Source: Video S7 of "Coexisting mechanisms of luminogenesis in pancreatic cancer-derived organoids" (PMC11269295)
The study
The authors grow branched organoids in collagen I gels from primary mouse pancreatic ductal adenocarcinoma (PDAC) cells (Ptf1a-Cre/+; KrasG12D/+) and use live imaging, stains and drugs to ask how solid branches become hollow, and what cell death, fluid and the cytoskeleton do in it.

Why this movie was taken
It follows cell death in an organoid at the stage after lumen formation, from about day 14 of culture. No drug treatment is mentioned. Green is a NucView 530 reporter of caspase-3/7 activity, a sign of apoptosis; magenta is F-actin labelled with SiR-actin. Single panel, two-colour overlay; each frame is a summed projection of a confocal z-stack, so depth is flattened. One frame every 25 min, clock in hh:mm:ss, running from 0 to about 42 h. Scale bar 100 µm. The last frame is almost black.

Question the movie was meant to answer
Do cells in the organoid's epithelium show caspase activity or actin changes at this stage, and if so when, and where are those cells and do they move?

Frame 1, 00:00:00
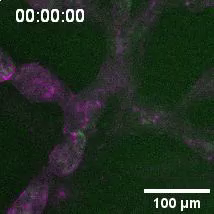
Pancreatic cancer cells have built a network of epithelial branches inside collagen I. At this stage, about day 14, the branches should be hollow, with cells joined to one another around a fluid-filled lumen. In such epithelia, cortical F-actin supports cell shape and is usually enriched at the lumen-facing surface and at junctions, where its tension balances luminal pressure. When a cell commits to apoptosis, caspase-3/7 cleaves the NucView substrate and frees a dye that binds DNA, so a dying cell should acquire a bright nucleus. The movie asks whether such deaths still occur once the lumen exists, and whether the dying cells stay in the wall, get shed or move.

At the start the organoid is largely intact and quiet. Several branches meet at a junction, and on one side they form swollen segments separated by narrow necks, perhaps where the lumen is locally distended, though the summed projection does not resolve the cavity. F-actin is concentrated in patches at the junction, in one swelling and at a neck. Caspase signal is scarce: a small patch lies beside the actin-rich neck, too diffuse to call a single apoptotic nucleus. The thinner branch in the close-up has a few actin foci with faint NucView specks among them, only a little weaker than the neck patch and again not a clear nucleus, perhaps remnants of earlier deaths. Its dimness may reflect depth or dye access rather than less actin.

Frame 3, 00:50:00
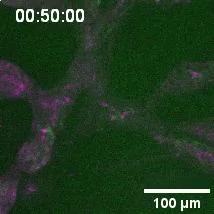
The organoid keeps its architecture over these 50 minutes, and no new caspase-positive nucleus clearly appears. All the branches, and even the separate actin-positive spot outside them, shift together by about 45 µm while keeping their spacing. This is most simply drift of the gel or stage, so it says nothing about cell migration.

Relative to the tissue, the caspase patch stays beside the actin-rich neck, as a faint arc along one edge. Whatever carries it is being held there, with no sign of shedding. Cleaved NucView dye stays on DNA, so the patch could record an earlier death as well as ongoing caspase activity. The reporter's rise across the cell-free collagen is background, not apoptosis.

F-actin at the neck now extends as a short streak toward the swelling. Cells there may be tightening their cortex or junctions, but a slight change in focus could look the same. The other main actin foci keep their places, which suggests a stable epithelium.

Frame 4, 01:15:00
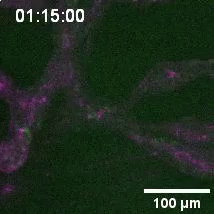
The epithelium stays in a quiet, steady state. No new caspase-positive nucleus clearly appears, and every branch, together with the separate actin-positive spot outside them, shifts by another 35 µm or so as one piece. That is continuing drift, with no sign of cells changing places.

The caspase signal remains a faint arc along the same edge of the actin-rich neck. It has neither condensed into a bright nucleus nor moved toward a lumen, so its carrier is probably remnant material or a cell retained in the wall. The reporter has dimmed across the cell-free collagen, which supports reading its earlier rise there as background.

The actin streak at the neck persists, making a stable cortical or junctional structure more likely than a brief contraction. F-actin stands out slightly more along the swelling's rim and in the thinner branches. Because it does so in several places at once, continued SiR-actin uptake, a focus shift or the darker background is likelier than coordinated actin assembly.

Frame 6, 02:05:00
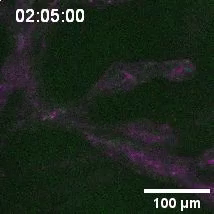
The epithelium remains quiet: its cells keep their arrangement and no clear new apoptotic nucleus appears. The network has drifted about another 65 µm as a unit, carrying the swelling and its caspase arc out of view, so the arc's disappearance does not mean its carrier was cleared or shed.

In the thin central branch, faint NucView specks sit beside a compact actin focus. They have been there since 00:00 and have kept roughly the same spacing, about one cell width, so whatever carries them is held in place. They could be remnants of an earlier death or a weakly positive cell, and the overlap of both signals also allows for debris.

Drift has brought two rounded branch ends into view. The upper one holds an elongated actin focus, perhaps lumen-facing cortex or junctions, though the projection cannot tell. A faint spot beside it is too weak to call caspase activation. Neither end visibly lengthens or retracts.

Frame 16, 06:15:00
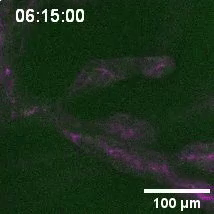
The epithelium still shows no clear new caspase-positive nucleus after six hours, so apoptosis remains rare in the part in view. The drift, about 25 µm by 02:55, then nearly stops. The branches keep their outlines and neither rounded end visibly grows or retracts. The mixed NucView and actin specks in the thin central branch stay put but fade, more like a persisting remnant than a cell entering apoptosis.

Actin organisation is now easier to read. A branch brought in by the drift carries a continuous F-actin line along its middle, flanked by dimmer tissue, and this line lasts for hours. Cells there are probably polarised, with their actin-rich apical cortices facing a narrow or collapsed lumen; the projection shows no open cavity. The upper branch has shorter axial streaks, which fit the same arrangement.

From about 05:00, compact actin foci also stand out at the base of the lower branch and in the stem. Cells may be reinforcing junctions locally, though a focus shift could reveal the same structures.

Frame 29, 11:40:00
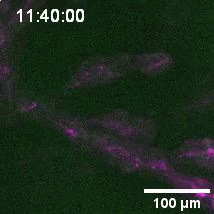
The epithelium now mainly redistributes actin, with no clear new caspase-positive nucleus. F-actin sharpens into a compact focus at the stem base by about 07:55, then into a cluster farther along the stem by about 09:10. A short streak in the thin central branch follows by about 10:00, and a bright spot on the axial line of the branch at the edge by about 10:50. Each then persists, while the focus in the left branch softens. This staggered pattern argues against uniform SiR-actin uptake, though local depth changes remain possible. Cells may be gathering actin at junctions or along narrow apical surfaces; no open lumen or constriction is resolved.

The central streak lies where the mixed NucView and actin specks were, so my remnant reading is weaker there: living cells with cortical actin now seem likelier. Branch outlines hold, and the roughly 7 µm common shift is drift, so the foci show no independent migration.

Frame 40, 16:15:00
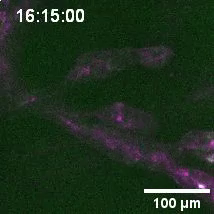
Cells in the epithelium now activate caspase-3/7, ending the quiet phase. The first clear rise is in the branch at the edge, where a diffuse mixed signal builds along one flank from about 12:05, peaks at 13:20 and fades to about half by 15:00. A compact NucView patch appears on the opposite flank by 16:15. With no visible path between them, these are probably separate cells or debris rather than one migrating cell.

At the far end of the stem, away from the network junction, NucView signal joins a pre-existing actin focus by 15:25 and is intense by 16:15. Other strong actin foci lack it, which argues against simple bleed-through. Actin was enriched there hours before the caspase signal; the dying cell or its neighbours may be contracting cortex, as in epithelial extrusion elsewhere, but no shedding is resolved. A separate actin cluster, still NucView-negative, condenses about 25 µm away by 16:15.

Actin also condenses in the lower rounded branch, from a spot at 14:35 to a short crosswise streak by 15:25, without clear caspase signal. Cells there may be remodelling junctions or a narrow apical surface. The shared shift of about 10 µm is drift.

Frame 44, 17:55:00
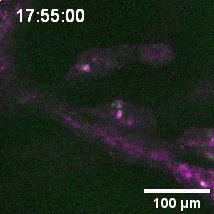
Apoptotic caspase activity now appears at two more sites, in the two rounded branches, and in both it follows local actin condensation. In the lower branch, the actin streak intensifies through 17:05. By 17:30 NucView signal overlaps its compact part and forms separate specks at the branch margin, consistent with fragmenting nuclei, though these are too small to resolve. In the upper branch, an elongated actin focus rounds up and brightens by 17:30, then gains caspase signal by 17:55. My earlier reading of the lower-branch streak as junctional or apical remodelling now looks less likely; the dying cell or its neighbours are probably contracting cortex.

Actin condensation alone does not yet predict death: the new cluster beside the far-stem site strengthens without clear NucView signal, which also argues against bleed-through. The far-stem signal persists, while the patch in the branch at the edge weakens, perhaps through dispersal or a change in depth. All sites share a shift of about 4 µm, so no migration or shedding is evident.

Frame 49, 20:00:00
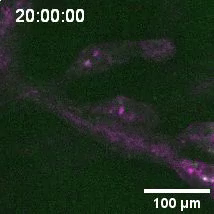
Apoptotic activity is spreading along the far end of the stem while it fades in the lower rounded branch. From 18:20 NucView signal rises at the brightest focus of the actin cluster that formed by 16:15, and by 18:45 separate specks lie on either side of it, roughly one to two cell widths away; they persist through 19:35, then weaken. This cluster was caspase-negative in my last note, so here death follows actin condensation by about two hours. The dying cell or its neighbours could be contracting, or the sites may simply coincide in projection. The older cluster midway along the stem, gathered by 09:10, stays NucView-negative and dims.

In the lower branch, the marginal specks dim by 18:20 and are nearly gone by 18:45, while the actin streak outlasts them. Because the cleaved dye binds DNA, such rapid loss suggests that fragments dispersed, were engulfed or left the imaged depth; none is seen being shed.

The upper branch's caspase-positive focus persists but dims, as a second actin focus nearby sharpens without clear NucView. At the original far-stem site, the mixed signal lengthens along the stem, perhaps through fragmentation or a second dying cell. All sites share about 7 µm of drift, so no cell migration is evident.

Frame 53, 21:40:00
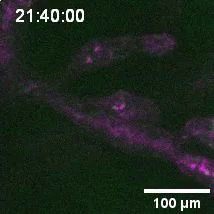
The lower rounded branch enters a second round of apoptotic caspase activity, about two hours after its first signal faded. By 20:25 a second actin focus sharpens beside the older streak, and by 20:50 strong NucView signal flanks the actin on both sides, spanning about 20 µm. The reporter therefore rises within one 25-min interval and has dimmed by 21:40. Because actin again condensed first, a neighbouring cell has probably begun to die, its nucleus perhaps fragmenting around contracting cortex. Earlier remnants returning to the imaged depth could look similar, so clearance of the first cell is less certain than I suggested.

In the upper branch, the caspase-positive focus loses its NucView signal by 21:15 but keeps its actin. Far-stem signal also weakens while actin gathers next to it by 21:40. The general drop in reporter background comes too late to explain all the dimming. Shared drift of about 7 µm leaves no clear cell migration, and no shedding is resolved.

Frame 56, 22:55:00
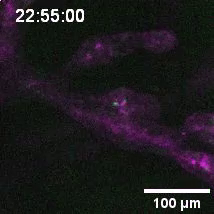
The apoptotic material in the lower rounded branch persists and becomes more clearly separated from the actin beside it. NucView dims through 22:05. By 22:55 it forms two discrete specks about 14 µm apart, one on each side of an actin focus that has lost its earlier compact brightness. Reporter background falls over the same period, so these specks probably mark dye bound to DNA in nuclear fragments or in two dying cells. Actin also appears just below, toward the stem, from 22:30, perhaps as neighbours rearrange their cortex around the remnants. The specks stay within the branch, with no visible shedding.

Elsewhere no new death clearly begins. The far-stem NucView signal weakens while its actin stays strong, though the falling background may contribute. The upper branch keeps both actin foci without renewed caspase signal, and the one nearer the branch base softens. The shared shift of about 5 µm is drift, and branch outlines hold, so these deaths have not visibly disrupted the epithelium.

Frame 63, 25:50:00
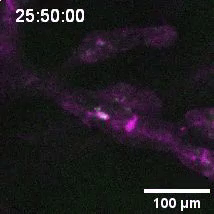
Apoptosis now begins in the stem beneath the lower rounded branch, again after local actin condensation. One cluster gathers there by 23:45 and a second, about 45 µm away, by 24:10; both are intense by 25:00. At 25:50 the first gains strong NucView signal, with a separate speck beside it, about two hours after its actin appeared and within one frame interval. The second, equally actin-rich, stays caspase-negative, so bleed-through is unlikely. The dying cell or its neighbours are probably contracting cortex, and the second site could be an earlier stage of the same process or junctional remodelling.

In the lower branch, the remnants brighten briefly at 24:10, with another speck toward the stem, then fade but remain in place. In the upper branch the focus farther from its base, about 24 µm from the one that was positive earlier, becomes NucView-positive at 24:10, so a second cell there has probably begun to die.

The edge branch rounds off its pointed end. The axial actin line behind the tip fades, and by 24:35 a small actin-positive spot is left in the collagen about 10 µm from the rounded end. Probably the tip cells have drawn back; in these cultures leading cells retract their invasive protrusions as branch tips round up (PMC9445099), though there this was described at an earlier stage. The shared shift of about 6 µm is drift; no shedding is resolved.

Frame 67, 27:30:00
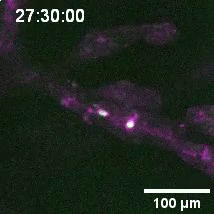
The second actin-rich site in the stem now becomes apoptotic, so it was probably an earlier stage of the same process rather than junctional remodelling. Its elongated actin mass rounds into a bulb by 26:40 while the bulb is still NucView-negative. By 27:05 the bulb, about 12 µm across and plausibly one cell, is strongly caspase-positive, about three hours after its actin first gathered. An actin tail still points toward the lower rounded branch. The cell has probably contracted its cortex, perhaps with help from neighbours. Because NucView must be cleaved and bind DNA, weak caspase activity could have begun before the visible rise.

The first stem site stays strongly positive in place, while the remnants in the lower branch fade almost completely and the upper branch's focus loses most of its NucView signal. Actin also strengthens farther along the stem from 26:15. Faint specks near it at 27:30 are too weak, against a raised reporter background, to call another death. The shared shift of roughly 5 µm is drift; no shedding is resolved.

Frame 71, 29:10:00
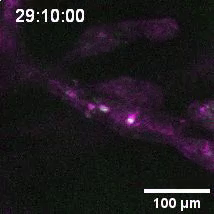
Apoptotic caspase activity is spreading to more cells along the stem, while the two dying cells already there stay in place. At the actin cluster about 60 µm from the first stem site, on the side away from the bulb, NucView signal appears by 28:20, persists through 28:45, then weakens. Between this cluster and the first site, actin condenses into a compact focus by 28:45, and a NucView-positive patch flashes about 15 µm from it, toward the collagen-facing margin, on a small actin bump that was already there. Half its signal is gone one frame later. Its position would fit a fragment or dying cell being pushed out basally, but it does not travel, so nuclear debris lying low in the wall is as likely.

The first site's signal softens. In the bulb, NucView contracts toward one end while actin stays strong around it and in its tail, as if the nucleus were condensing within contracting cortex, although the reporter background also falls.

In the branch at the edge, an actin focus sharpens from 27:55, and faint NucView signal rises beside it by 29:10, suggesting renewed death. The dying sites share roughly 7 µm of drift; the left cluster's extra 5 µm could be signal redistribution, so migration and shedding remain unproven.

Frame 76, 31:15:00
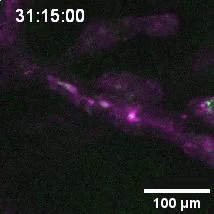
Apoptotic activity now moves up to the left stem cluster and the branch at the edge, while the older stem sites wane. In the left cluster, F-actin draws out into a streak along the stem by 30:00. By 30:25 NucView fills much of it, tapering away from the bulb over roughly 30 µm. That is long for one condensed nucleus, so a second dying cell has probably joined the one seen at 28:20, or fragments are being squeezed along the stem or a narrow lumen. The left cluster's earlier extra displacement therefore fits signal redistribution better than migration.

In the branch at the edge, NucView strengthens from 29:35 and by 30:25 forms several specks beside an actin focus that stays largely separate, consistent with nuclear fragmentation or several dying cells.

The bulb loses much of its NucView from 30:00 but keeps its actin, and the first stem site dims more slowly. Because signal rises elsewhere meanwhile, falling background alone cannot explain this; dispersal or a depth change could. A faint speck in the lower rounded branch at 31:15 is too brief to call. The shared 6 µm shift is drift, and no shedding is resolved.

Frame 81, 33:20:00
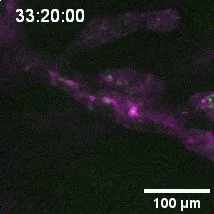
Apoptotic activity returns to the lower rounded branch for a third time, while it wanes along the stem. Near the end of this branch closer to the left stem cluster, F-actin condenses into a focus by 32:30, and NucView joins it by 32:55. This lag of about 25 minutes is much shorter than the two to three hours at the stem sites, so the dying cell probably contracts its cortex close to when caspase-3/7 activity becomes detectable. The faint speck I called too brief at 31:15 remains about 18 µm from the new focus, so it is more likely a lasting remnant or a second dying cell.

In the stem, NucView fades from the left cluster and almost disappears from the bulb after 32:05, while the bulb's actin stays strong. The first site keeps some NucView as actin extends from it toward the bulb, perhaps as neighbours remodel their cortex around the remnants. The edge branch's specks persist but dim. A shared drift of about 8 µm accounts for the displacement; no migration or shedding is resolved.

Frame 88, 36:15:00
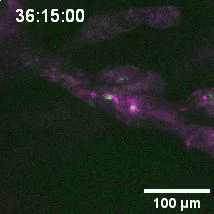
Apoptotic signal returns to the older stem sites after a brief flare in the lower rounded branch. By 33:45 that branch's middle speck brightens, and a diffuse curved streak carrying NucView and actin appears toward its opposite end, without an actin focus there beforehand. About 25 µm long, it is probably debris or several fragments, perhaps along a narrow lumen, and it fades by 35:25. The focus from 32:55 also fades, but the middle speck reappears at 36:15, so its material stays in place.

In the stem, NucView rises again at the first site and in the bulb from 35:25, peaking around 35:50 while the reporter background falls. The bulb's signal is a compact spot within an actin-rich surround, fitting a condensed nucleus; at the first site it lies beside the actin tail. Further cells may be dying there, but the near-simultaneous rise could also mean old remnants re-entering the imaged depth.

At the far end of the stem, a cell or part of one now moves basally. An actin focus that had sat still inside the stem shifts about 10 µm toward the collagen between 35:00 and 36:15, on top of the shared 5 µm drift, while the bulb and its neighbours hold their places. The stem's outline begins to bulge around it. This could be the start of basal extrusion, although no clear NucView signal marks it yet and a local contraction pulling on the focus could look the same.

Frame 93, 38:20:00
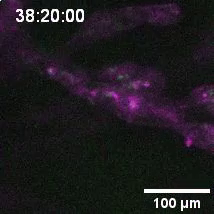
Apoptotic caspase activity now appears farther along the stem, beyond the left cluster and almost 100 µm from the first site. Loose F-actin there condenses by 37:05, and NucView fills the focus by 37:30, then holds at 37:55 as the reporter background falls. This again fits cortical contraction by a dying cell or its neighbours just before caspase activity becomes detectable.

In the lower rounded branch the order differs. A diffuse patch carrying NucView and actin appears by 36:40, and only afterwards does actin sharpen into two foci about 16 µm apart. The outer one looks ring-like at 37:55, possibly cortex rounding around one cell or neighbours enclosing a remnant. Actin condensation therefore does not always visibly come first, and my debris reading of the earlier streak in this branch is less secure.

At the stem's far end, the focus that moved basally now stays at the collagen-facing margin and its F-actin nearly doubles. Only a trace of NucView lies at its collagen-facing tip from 37:30. Actin contracting around a cell displaced toward the matrix would fit basal extrusion, which mutant K-Ras is reported to favour in pancreatic cancer cells (PMC6030118), but death of this cell is not established. The bulb and first site lose NucView while keeping actin; the falling background contributes. Shared drift is about 4 µm, and nothing detaches into the collagen.

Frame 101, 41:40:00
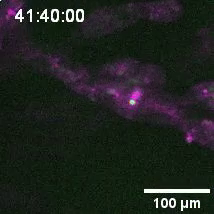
A cell at the stem bulb now shows strong caspase-3/7 activity, more than 14 hours after the bulb first became NucView-positive. Its F-actin lengthens toward the lower rounded branch from 39:35, leaving a brighter end near that branch and a dimmer one opposite. At 41:40 a compact NucView spot, about 9 µm across, appears at the dimmer end within one frame interval. It is probably a second dying cell with a condensed nucleus, its neighbours or its own cortex contracting alongside; a remnant returning to focus remains possible.

In the lower branch, NucView flares in two patches at 38:45, then fades along with the neighbouring actin foci, as fragments disperse or leave the imaged depth. A new actin patch there by 41:15 has no clear caspase signal. The farther stem site loses its NucView by about 40:00, while cells near the network junction concentrate actin from 40:25.

At the stem's far end, the basally displaced focus keeps gaining actin and from 40:25 carries weak NucView that persists to 41:40. The signal exceeds that of brighter actin foci without caspase activity, so bleed-through is unlikely. A cell being extruded basally is probably dying there, after moving toward the collagen rather than before, but it has not left the stem. Shared drift is about 5 µm; the bulb's changes need no cell migration.

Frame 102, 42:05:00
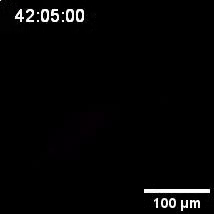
The organoid's state at this last time point cannot be read, because F-actin, NucView and even the reporter background in the collagen all vanish within one frame interval. Dying cells would not darken the cell-free gel, so this is almost certainly the end of image acquisition, not collapse of the epithelium or clearance of its remnants. The bulb's new NucView spot therefore rests on a single frame, and my reading of it as a second dying cell stays provisional.

Up to 41:40 the movie shows a long quiet phase, then scattered caspase activity, first in the edge branch from about 12:05 to 13:20 and from about 15:25 in the stem and other branches. At several sites F-actin condensed first, by under half an hour to several hours, which probably reflects cortical contraction by dying cells or their neighbours; in the lower rounded branch this order sometimes failed. Most signals stayed local. The exception is the far-end stem focus, which moved about 10 µm to the collagen-facing margin, gathered actin and only later turned weakly NucView-positive. That is the movie's best candidate for basal extrusion, though complete detachment was not seen and shedding into a lumen was not resolved.

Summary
The pancreatic cancer cells form collagen-embedded branches whose walls depend on cortical F-actin for shape and cohesion. When a cell enters apoptosis, caspase-3/7 frees NucView dye to bind its DNA. From 00:00 to about 12:00 the epithelium is quiet: a faint caspase arc and specks persist, but no clear new death occurs, while F-actin gathers into local foci from about 05:00. Caspase activity first rises in the edge branch (12:05–13:20), then at the far end of the stem (15:25–16:15), in both rounded branches (17:30–17:55) and again in the lower one (20:50). From 25:50 to 31:15 it appears at several sites along the stem and in the edge branch, and flares recur until 41:40. Actin often condenses first, by under half an hour to about three hours, probably as the dying cell or its neighbours contract their cortex. Late on, one actin focus at the stem's far end moves to the collagen-facing margin and later turns weakly NucView-positive. Signals often fade within hours, and the epithelium stays continuous through these scattered deaths. Most other displacement is drift shared by the whole organoid.

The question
The movie answers this largely. It shows both caspase activity and actin changes at this stage: caspase signal is scarce at 00:00 and 11:40, present as two specks in the lower rounded branch at 22:55, and strong at several stem sites and in the edge branch at 31:15. The bulb and most other positive sites move little beyond the shared drift. The exception is the far-end stem focus, which shifts about 10 µm toward the collagen between 35:00 and 36:15, with the outline bulging around it, as expected for early basal extrusion; it has not detached by 41:40. The summed projection does not resolve a lumen, so it cannot say whether the other dying cells sit in the wall or the cavity, and shedding or small movements could be missed. Early drift changed the field, and 42:05 is unreadable.

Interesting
First, at the stem's far end, displacement and actin gathering come before NucView: the focus moves by 36:15, its actin doubles, and weak NucView is clear only from 40:25. A cell may be pushed or crawl out basally and die afterwards. Mutant K-Ras is reported to bias pancreatic cancer cells toward basal extrusion (PMC6030118). I am confident of the movement, less so that it is one cell being extruded. Side views of the stacks with membrane and basement-membrane labels, with and without caspase inhibition, would test it.

Second, actin condensed before caspase signal at many sites; the stem bulb took about three hours (24:10–27:05). Cells may contract, or be squeezed by neighbours, before dying; in other epithelia both the extruding cell and its neighbours form contractile actomyosin (PMC7810754). I am moderately sure of the order and unsure of the cause, since NucView may lag. Mosaic LifeAct with a faster caspase sensor, with and without myosin inhibitors, would help.

Third, deaths cluster and recur, and NucView often fades while actin remains, as in the bulb after 30:00. Dying cells might sensitise neighbours, and neighbours may engulf remnants. The fading is fairly sure, the mechanisms are guesses, as remnants could re-enter focus. Nuclear tracking in unprojected stacks and a phagosome acidity sensor would separate these.

